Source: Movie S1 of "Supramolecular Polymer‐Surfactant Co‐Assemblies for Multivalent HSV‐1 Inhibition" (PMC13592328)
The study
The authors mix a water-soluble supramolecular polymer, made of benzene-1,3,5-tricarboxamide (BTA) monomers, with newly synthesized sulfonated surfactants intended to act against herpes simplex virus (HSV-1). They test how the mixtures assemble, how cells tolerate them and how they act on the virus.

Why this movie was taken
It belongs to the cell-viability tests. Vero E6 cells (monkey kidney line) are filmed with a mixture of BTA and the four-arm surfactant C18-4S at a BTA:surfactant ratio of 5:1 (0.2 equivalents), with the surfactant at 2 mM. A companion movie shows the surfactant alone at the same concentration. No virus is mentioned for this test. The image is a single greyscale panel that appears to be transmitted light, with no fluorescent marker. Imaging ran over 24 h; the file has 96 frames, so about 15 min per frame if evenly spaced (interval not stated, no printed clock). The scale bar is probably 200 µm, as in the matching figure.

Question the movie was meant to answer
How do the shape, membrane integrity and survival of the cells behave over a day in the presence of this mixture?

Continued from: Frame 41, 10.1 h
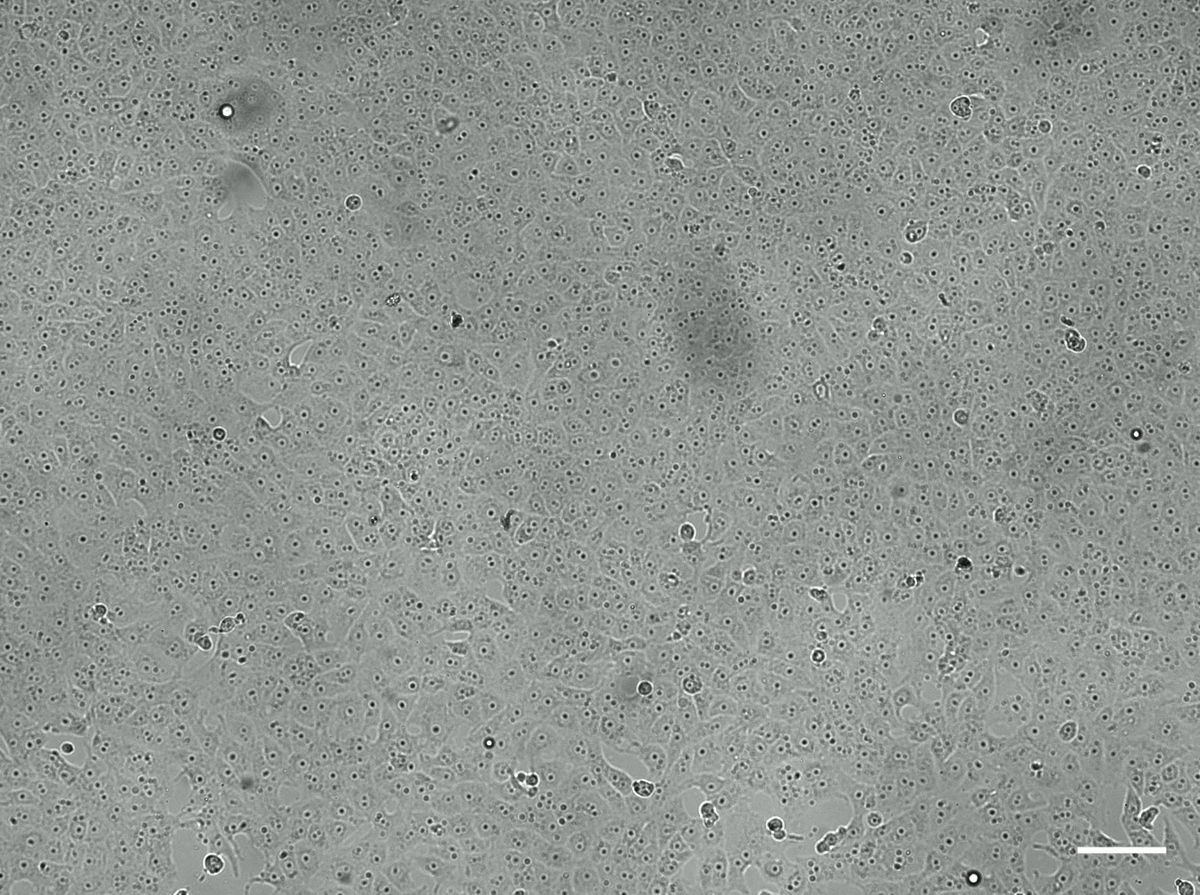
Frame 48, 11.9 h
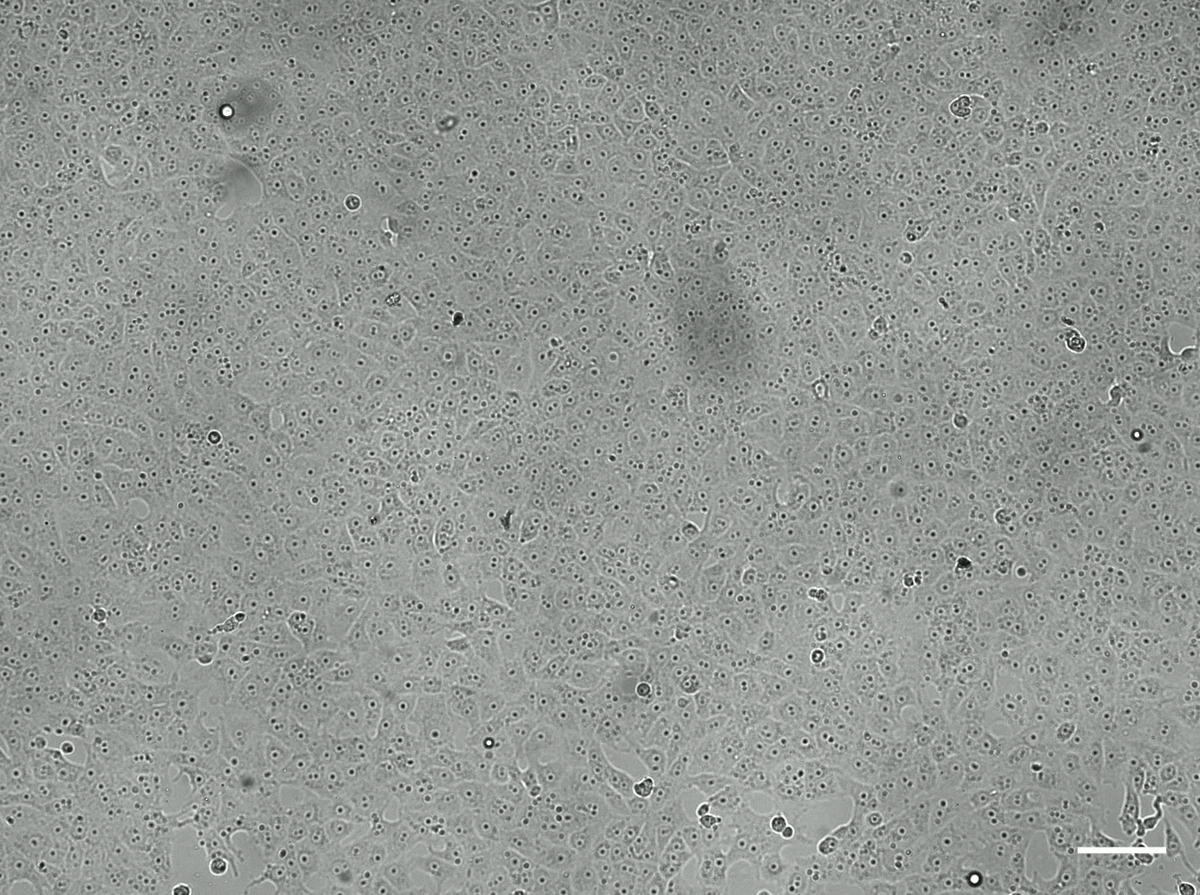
The sheet is repairing small interior defects, while its lower margin stays loose. Left of centre, neighbouring cells close the crescent-shaped space and narrow the gap beside it, probably by lamellipodial spreading and renewed cell-cell contact; the lobed body there also flattens into the sheet. Just below centre, the smaller round body loses its round form between 10.6 and 11.1 h, next to its low, granular partner, which keeps spreading. Both probable daughters are therefore rebuilding adhesions, more than an hour apart, and the gap beside them shrinks.

Near the lower edge, another pair of round bodies flattens by about 11.1 h, as expected of daughters respreading. Losses continue: a granular cluster at lower right becomes more prominent until 10.6 h, then fades, consistent with apoptotic blebbing and dispersal, and a new clear space opens at the right margin. The lower-right corner cells remain drawn out. Distinct nucleoli and active gap closure still argue against general lysis at half a day.

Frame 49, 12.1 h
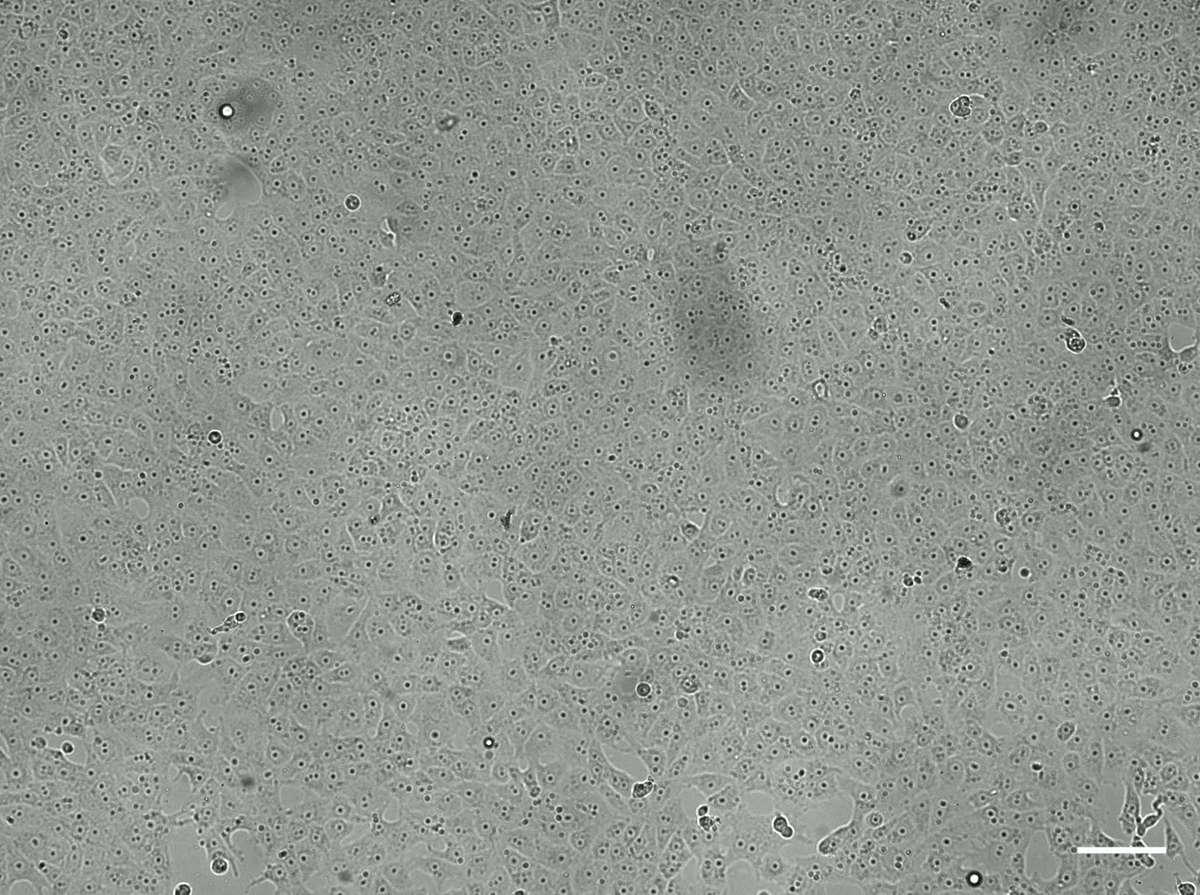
The sheet holds steady over this quarter hour, with only a few single cells changing shape. Near the right margin, an irregular cell pulls into a more compact, smooth body that keeps thin processes to its neighbours. Its actomyosin cortex is probably contracting while a few adhesions hold, either as it rounds for mitosis or as it begins to detach. Farther in, a partly rounded cell loses its bright rim and looks more granular and lobed. It could be flattening again or beginning to bleb, and one interval cannot separate these.

Most of the other compact bodies, including the dark, condensed one in the right half, stay where they were, as expected of dead cells or remnants stuck to the sheet. The lower and right-hand gaps keep nearly the same outlines, and nucleoli remain distinct. At about the midpoint of the day, cell changes are still scattered and asynchronous, rather than the sheet-wide failure expected from general membrane lysis.

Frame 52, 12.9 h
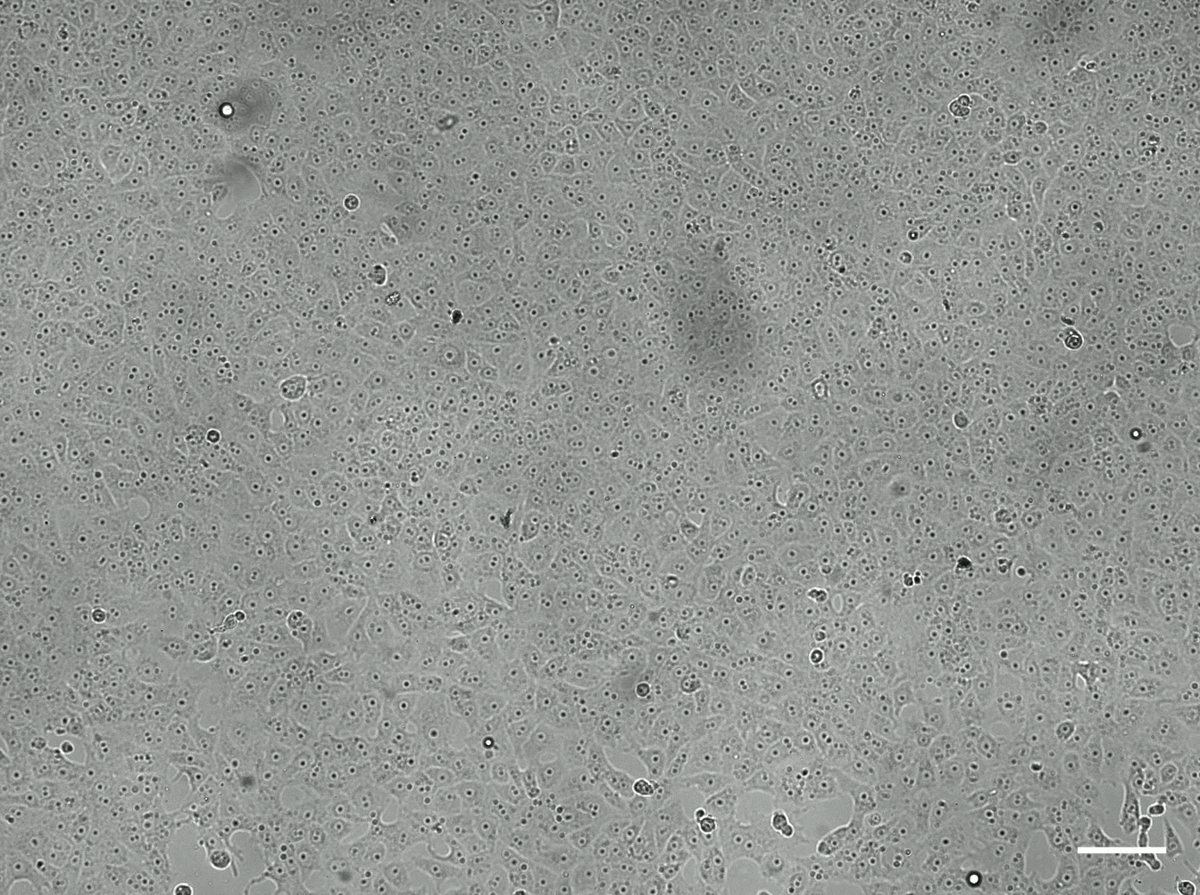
Single cells keep contracting and losing their spread shape while the sheet around them stays joined. Left of centre, a flat cell begins to round at 12.6 h and is a large, bright-rimmed body with a granular interior by 12.9 h. Above it, another cell becomes compact from about 12.4 h. Both probably stiffen their actomyosin cortex and release adhesions, as in mitotic entry, but neither shows a chromosome bar or division, so early death remains possible.

At the upper right and lower right, two other cells pull in unevenly and keep bright, thin processes. That suggests contraction against adhesions that still hold, and looks less like the smooth rounding of mitosis.

The compact cell near the right margin loses its body after 12.4 h, leaving a thin, branched remnant. This disfavours mitotic rounding and leaves detachment, collapse or respreading. The lower gaps barely change and nucleoli remain distinct elsewhere, so there is still no sign of sheet-wide lysis.

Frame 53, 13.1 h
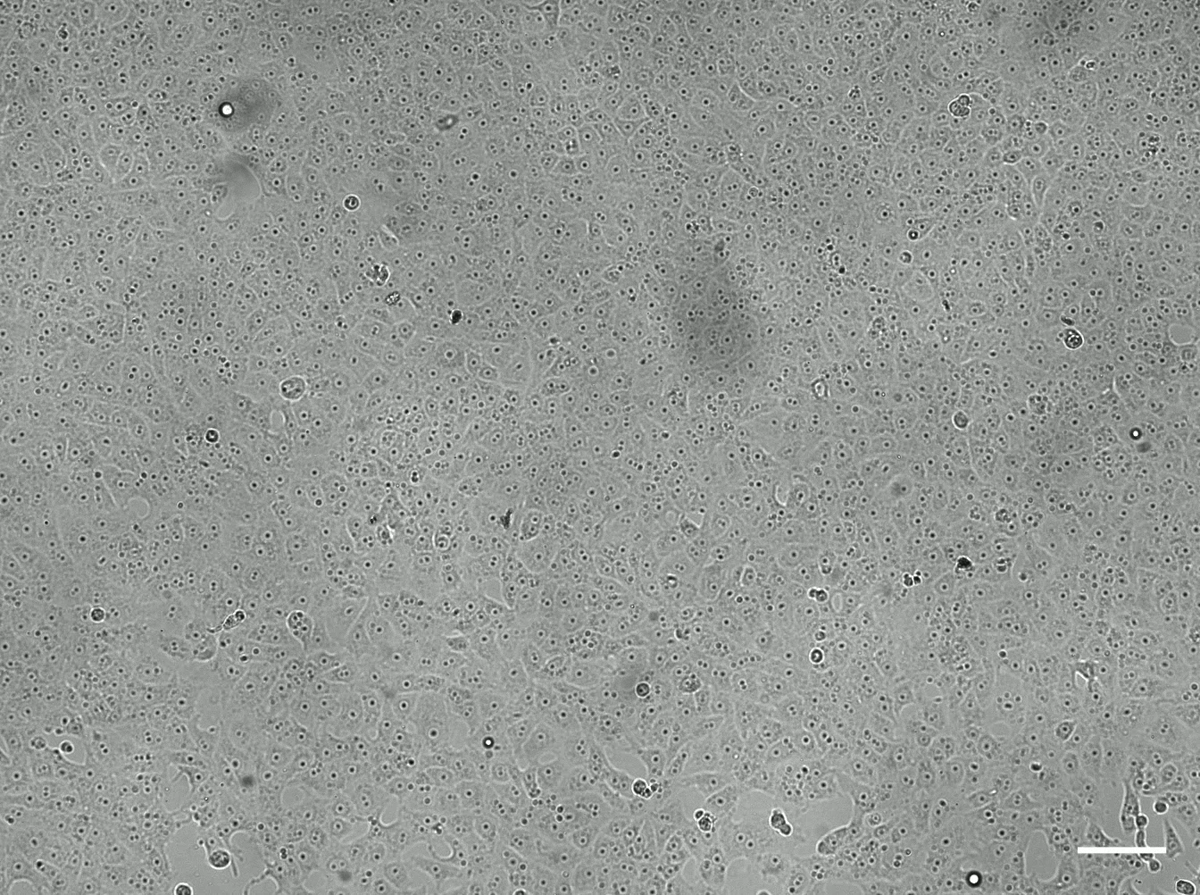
The sheet stays joined over this quarter hour, while a few single cells continue to change shape. Of the two cells that rounded left of centre, the upper one loses its smooth, bright-rimmed form and becomes two uneven, granular lobes. This could be the start of cytokinesis, which would explain the split into two, or blebbing as its cortex detaches from the membrane; no chromosome bar was seen beforehand and one interval cannot separate these. The larger cell below it stays round, with neither a chromosome bar nor a cleavage furrow, so its fate remains open.

At the upper right, the contracted cell's bright processes become less prominent, perhaps as it flattens or loses its last attachments. The branched remnant near the right margin also shrinks, which fits collapse or detachment better than respreading. A lower-margin cluster looks more lobed, consistent with apoptotic blebbing. The gaps barely change and nucleoli remain distinct elsewhere, so these look like individual cell fates rather than general lysis.

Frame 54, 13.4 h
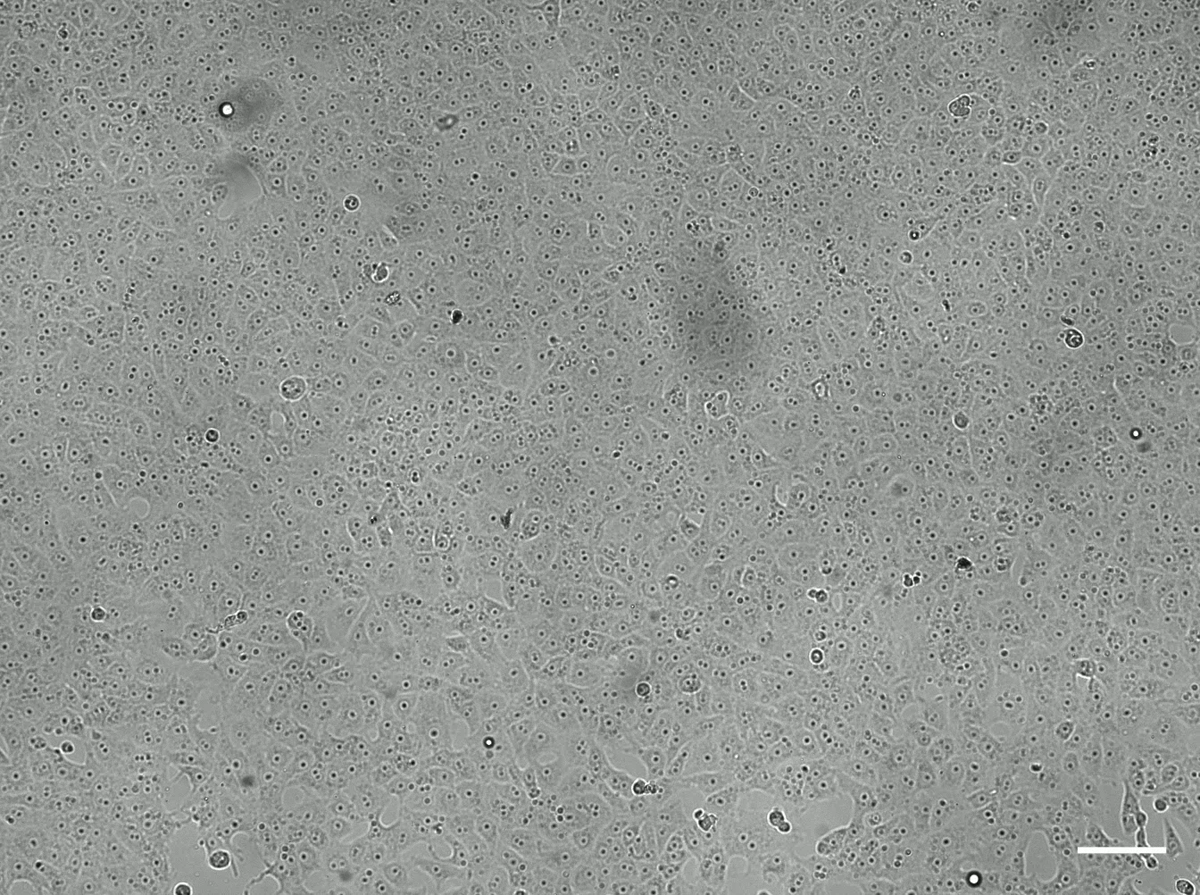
Single cells keep contracting within an otherwise joined sheet. Just right of centre, two neighbouring cells that lay flat at 13.1 h thicken together: the upper has a bright, lobed outline, and the lower shows a fainter one beside it. Both still contain separate dark nucleoli. In mammalian cells nucleoli are taken apart as mitosis begins [PMC3347620], so this looks like actomyosin contraction with adhesions letting go in non-mitotic cells, either from stress or before detachment, rather than mitotic rounding.

Left of centre, the larger lobe of the upper rounded cell becomes a compact, bright-rimmed sphere, with a low granular body beside it. That is what uneven respreading of two daughters would give, although a dying cell that blebs can also do it. The larger neighbour below stays round without dividing. At lower right, a cell with drawn-out processes becomes more compact, favouring continued retraction.

The branched remnant near the right margin fades further, consistent with collapse or loss. The gaps barely change and nucleoli remain distinct elsewhere, so losses still look scattered.

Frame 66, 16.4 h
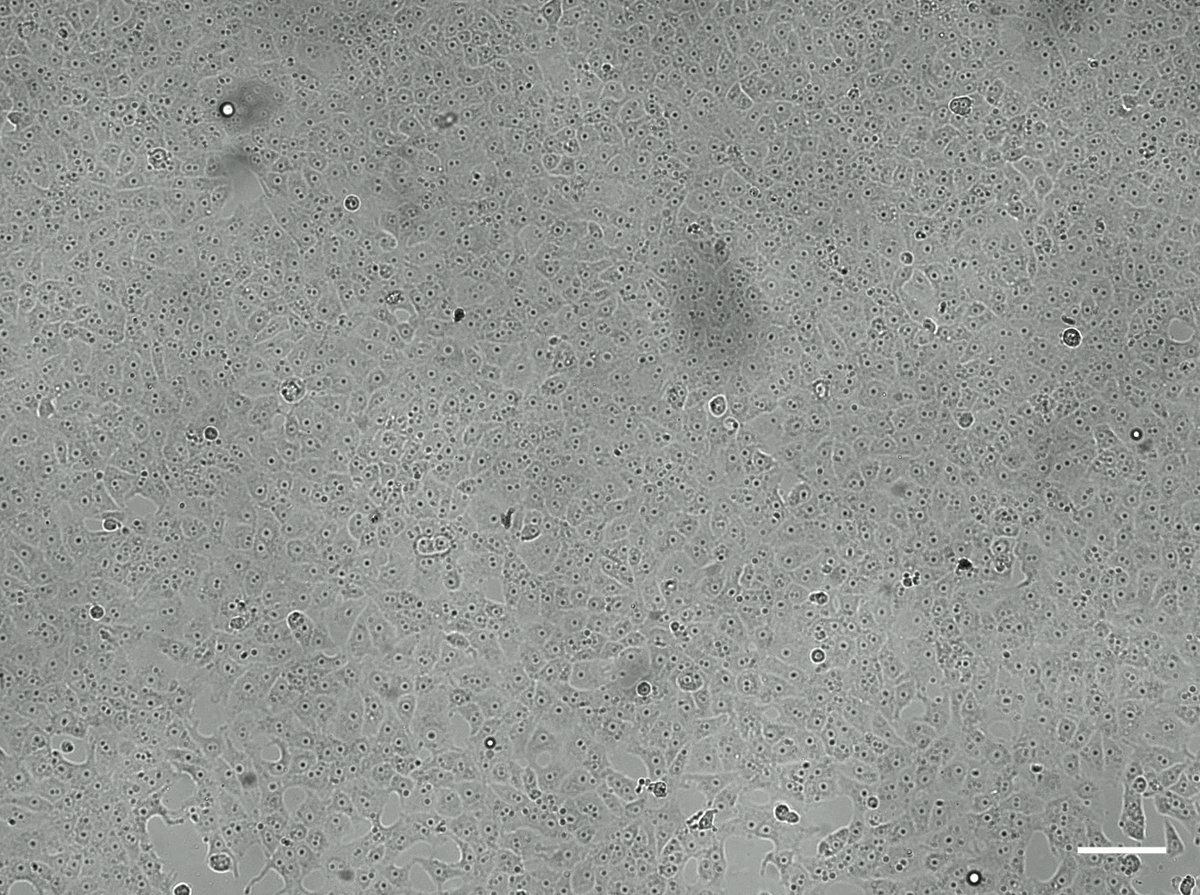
More cells now contract without passing through mitosis, and the joined sheet loosens further at its lower edge. The two neighbours just right of centre are separate rounded bodies by 13.6 h. Each keeps the dark nucleoli it had when flat, and neither showed a chromosome bar, so they contracted side by side rather than arising from one division. The lower one shrinks abruptly to a dark-edged remnant by 14.9 h, probably dying, while the upper stays round to 16.4 h.

Lower down, left of centre, another two adjacent cells slowly gain a shared bright outline from about 14 h. Each keeps a single nucleolus, so this also looks like gradual contraction and not a division.

Farther up, the sphere left from the two-lobed cell loses its bright rim by 14.4 h and stays as a low granular body; respreading after division and dying both remain possible. Its larger neighbour stays round and granular after more than three hours, with no sign of division.

Cells bordering the lower-left gap pull back, widening it by about 15% and leaving drawn-out edges, as expected when contractile tension exceeds adhesion. A small clear space also opens in the right half. Distinct nucleoli across the attached sheet still argue against general lysis.

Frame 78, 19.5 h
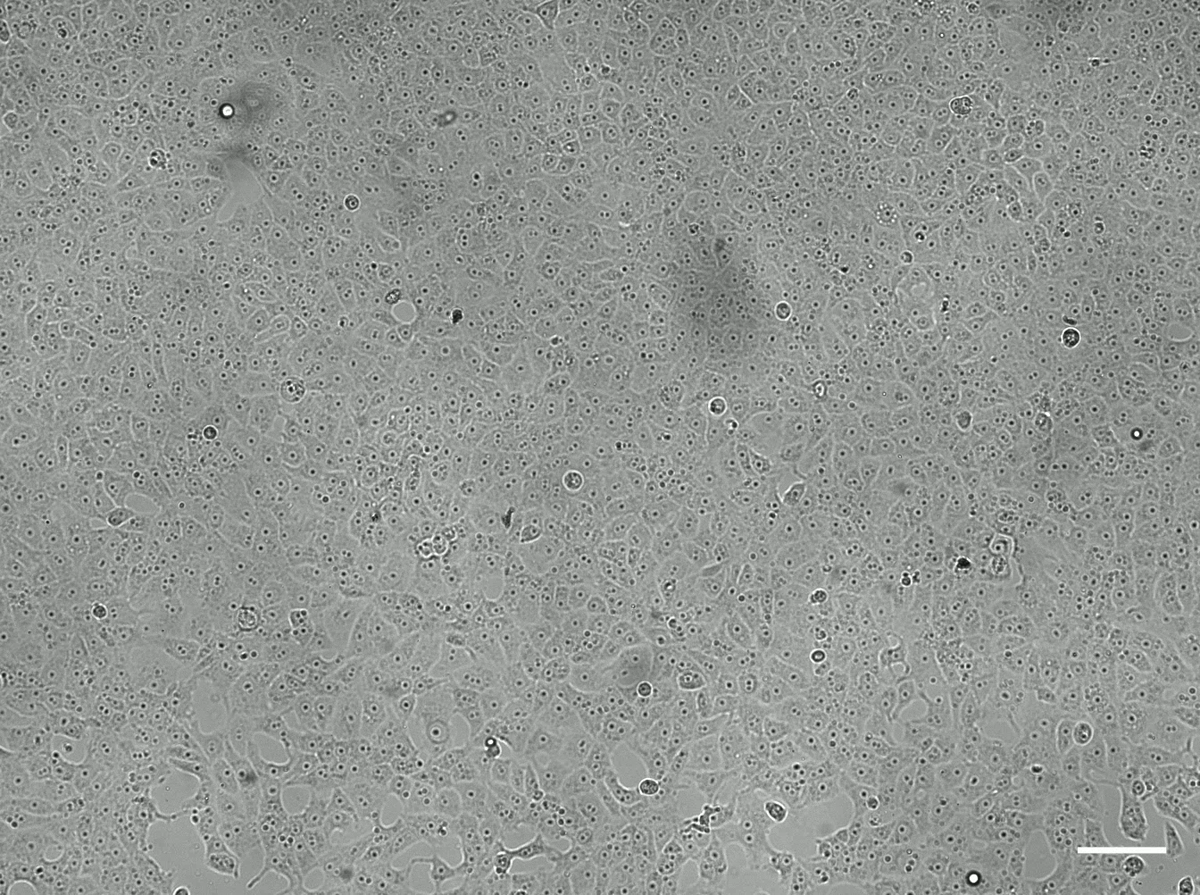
Cell contraction and survival continue in the joined sheet, and the newly rounded cells do not divide. Two flat cells round up, one in the upper right half by 16.9 h and one near the centre by 18.4 h. Both are still undivided spheres at 19.5 h. More than 2.5 h of rounding in the first suggests spindle-checkpoint delay, or contraction before detachment without mitosis. The larger granular sphere left of centre has stayed undivided for over six hours and is losing contrast, so a normal mitosis is very unlikely.

The two contracted cells lower down, left of centre, tighten further, and by 19.5 h a third neighbour draws in beside them to form a cluster. This favours local, shared contraction or loss of adhesion. Right of centre, the rounded cell and its shrunken neighbour do not respread.

At the edge of the lower-left gap, however, a rounded cell becomes angular again, probably by rebuilding adhesions. Some lower gaps enlarge, consistent with retraction or local loss. Distinct nucleoli across the attached sheet still oppose general lysis, although without an untreated control these failures cannot be assigned to the mixture.

